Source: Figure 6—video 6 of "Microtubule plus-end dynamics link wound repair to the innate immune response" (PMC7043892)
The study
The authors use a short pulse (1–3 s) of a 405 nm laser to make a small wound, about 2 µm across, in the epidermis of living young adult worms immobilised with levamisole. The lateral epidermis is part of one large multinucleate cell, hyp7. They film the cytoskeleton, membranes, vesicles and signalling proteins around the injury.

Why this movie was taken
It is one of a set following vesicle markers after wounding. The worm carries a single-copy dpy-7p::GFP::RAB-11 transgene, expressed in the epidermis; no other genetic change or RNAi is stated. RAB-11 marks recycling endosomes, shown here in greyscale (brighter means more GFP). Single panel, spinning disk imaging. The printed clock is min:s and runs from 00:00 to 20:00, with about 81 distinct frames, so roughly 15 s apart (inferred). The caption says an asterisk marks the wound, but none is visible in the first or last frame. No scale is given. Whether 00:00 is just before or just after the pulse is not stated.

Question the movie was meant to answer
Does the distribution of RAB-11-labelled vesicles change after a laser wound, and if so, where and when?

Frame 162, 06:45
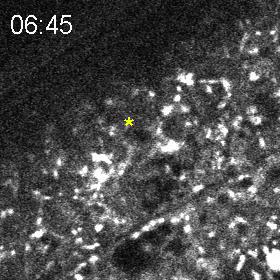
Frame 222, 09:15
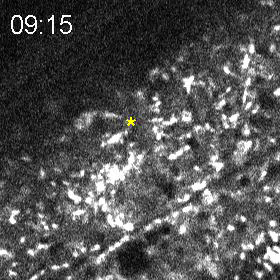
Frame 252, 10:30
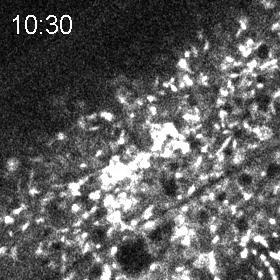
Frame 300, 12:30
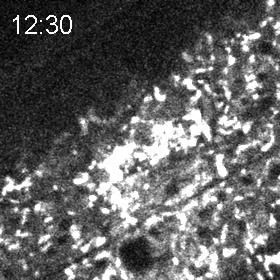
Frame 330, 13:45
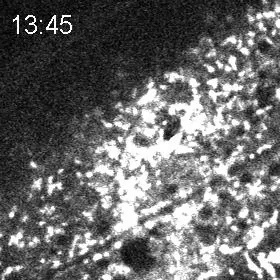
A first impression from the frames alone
Recycling endosomes border the void for minutes before they cover it, then stay as a dense patch. In the frames, RAB-11 endosomes cluster at the void's edge from about 05:45, form a broad band by 12:30, and cover the centre only at about 15:30-16:15. The patch lasts to 20:00. The delay is long for emergency patching. Inference: endosomes may first be held at a border, such as damaged cortex or an actin-rich rim, and enter once the zone closes or gains tracks. RAB-11 could then serve later surface replacement or retrieval of repair membrane. Fusion and sealing were not imaged.

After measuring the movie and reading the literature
Recycling vesicles mass beside, then over, a gap
In one laser-wounded worm, recycling vesicles built up mainly on one side of a vesicle-poor patch of skin several minutes before they covered it, but the patch lies about 5 micrometres from the marked wound, part of the covering coincides with movement of the specimen, and the slow build-up itself is already reported.

First, what could not be tested or went against the finding. It rests on one wound in one worm, in one focal plane. No second wounded RAB-11 movie, z-stack, actin channel or long unwounded control exists. When only frames before the specimen jump at 16:15 are used, the delay between the outer blocks and the centre of the zone shrinks from about 6 minutes to about 2, and the correlation with distance from -0.60 to -0.37. The order is also not specific to the void: 30 of 191 trial centres give as strong a correlation, and a one-way sweep fits nearly as well as a radial pattern. The sides rise unequally, at about 10-11 minutes on the left and upper left and about 14 on the right. Endosomes border one side; no rim is seen.

Position is the other weakness. The authors' asterisk and dashed circle lie about 72 pixels, roughly 5-6 µm, from the void, and the late gain is centred 62 pixels from the asterisk but 20 from the void. The marker may be displaced, the damage wider than marked, or the massing off-centre.

What is seen: the pulse is followed by a dark void that was absent at 00:00 and has mostly gone by 04:15, leaving smooth grey cytoplasm without bright endosomes. RAB-11 then masses beside it and the zone goes from half the control level at 07:30 to nearly twice by 17:00. Filling has begun before the jump (1.0-1.1 to 1.55 by 16:00). The dense patch lasts to 20:00, with saturation hiding any plateau.

Slow accumulation and persistence are in the source paper's text, Figure 7B and Figure 8 supplement 1. A periphery-then-cover order is published for PIP2 in the same cell. The RAB-5 movie accumulates with only about a 1-minute outer-first lag. The unwounded RAB-11 movie lasts 1:58, and its short-term changes overlap those of the wounded movie, so it excludes little. RAB-11 images differ over planes 0.3-0.9 µm apart, which keeps a depth change open.

The cause is untested. A border of damaged cortex or actin is possible but was never imaged, and an apparent match to ring-closure speed did not survive a change of threshold. I judge this ordinary delayed endosome recruitment with a one-sided approach in one wound. RAB-11 with Lifeact in z-stacks over several wounds, beside 20-minute unwounded controls, would show whether a waiting stage exists. Fusion, sealing and retrieval were not imaged.

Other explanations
1. Focus or depth change (about 0.22). For: Fig. 6 supp. 1A shows the RAB-11 field changing over planes 0.3-0.9 um apart; controls brighten; the specimen moves at 16:15; the pre-jump delay is only about 2 min. The smooth zone, about 4 um, could be a hyp7 nucleus (not identified). Against: a dark void is new after the pulse and changes over minutes; some relative filling precedes 16:15.
2. Sideways movement of an existing patch across the zone (about 0.13). For: gain centroid moves (138,167) to (154,179), one-way sectors and plane fit, jump at 16:15-17:00. Against: the boundary and dark body are registered; filling starts earlier.
3. Closing actin/microtubule rim or damaged cortex holds endosomes back, the first reader's idea (about 0.10). For: paper's actin rings are clear by 5 min; a similar order of front speed. Against: one-sided, off the marked wound, threshold-dependent, never co-imaged.
4. Spontaneous massing during long immobilised imaging (about 0.05). The 1:58 unwounded movie cannot exclude it; the paper plots recruitment times over several wounds.

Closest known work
PMC7043892 (source, opened, passages) is nearest: same movie, slow RAB-11 accumulation and persistence. Left as new: a one-sided, side-before-centre order in a single wound. PMC10176212 (opened, passages): hyp7 needle wounds; PIP2 recovers at the wound periphery within minutes and later covers the whole wound. Same order; different marker, wound and proposed source (local generation). PMC13762749 (opened, passages): Golgi, EEA-1 and RAB-7 compartments are recruited to hyp7 wounds, and large wounds form a lasting circumferential ESCRT-III assembly; no RAB-11 in the passages returned. PMC7855202 (C. elegans wound review, opened): no match for RAB-11, RAB-5 or endosom. PMC10667805 and PMC5053806: search entries only, not opened. Searches at checks gave no RAB-11 match; they cover only open titles and abstracts.

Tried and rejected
My first report's match to ring-closure speed (0.007 um/s from one fixed grey threshold, against 0.008 published) is withdrawn as support: normalised fronts between about 10 and 15 min give 27 to 15 px, 39 to 21 and 51 to 27 at thresholds 1.2, 1.4 and 1.6, i.e. about 0.003-0.006 um/s, non-monotonic at 1.2 and incomplete at 1.8. My statement that the RAB-5 centre fills together with its surroundings is corrected to an outer-first lag of about 1 min. Using the unwounded movie as a negative control is withdrawn. Display rescaling rejected (flat background); repeated frames removed. The jump as sole cause of filling is rejected, because the disc rises from 1.00-1.12 (14:45-15:00) to 1.55 (16:00) first, but single-frame noise is appreciable. The asterisk as centre of the order is rejected. Registration before 4:30 was unreliable and those frames were left out of the profiles. A drift estimate failed by code error. Fixed ROIs were superseded.

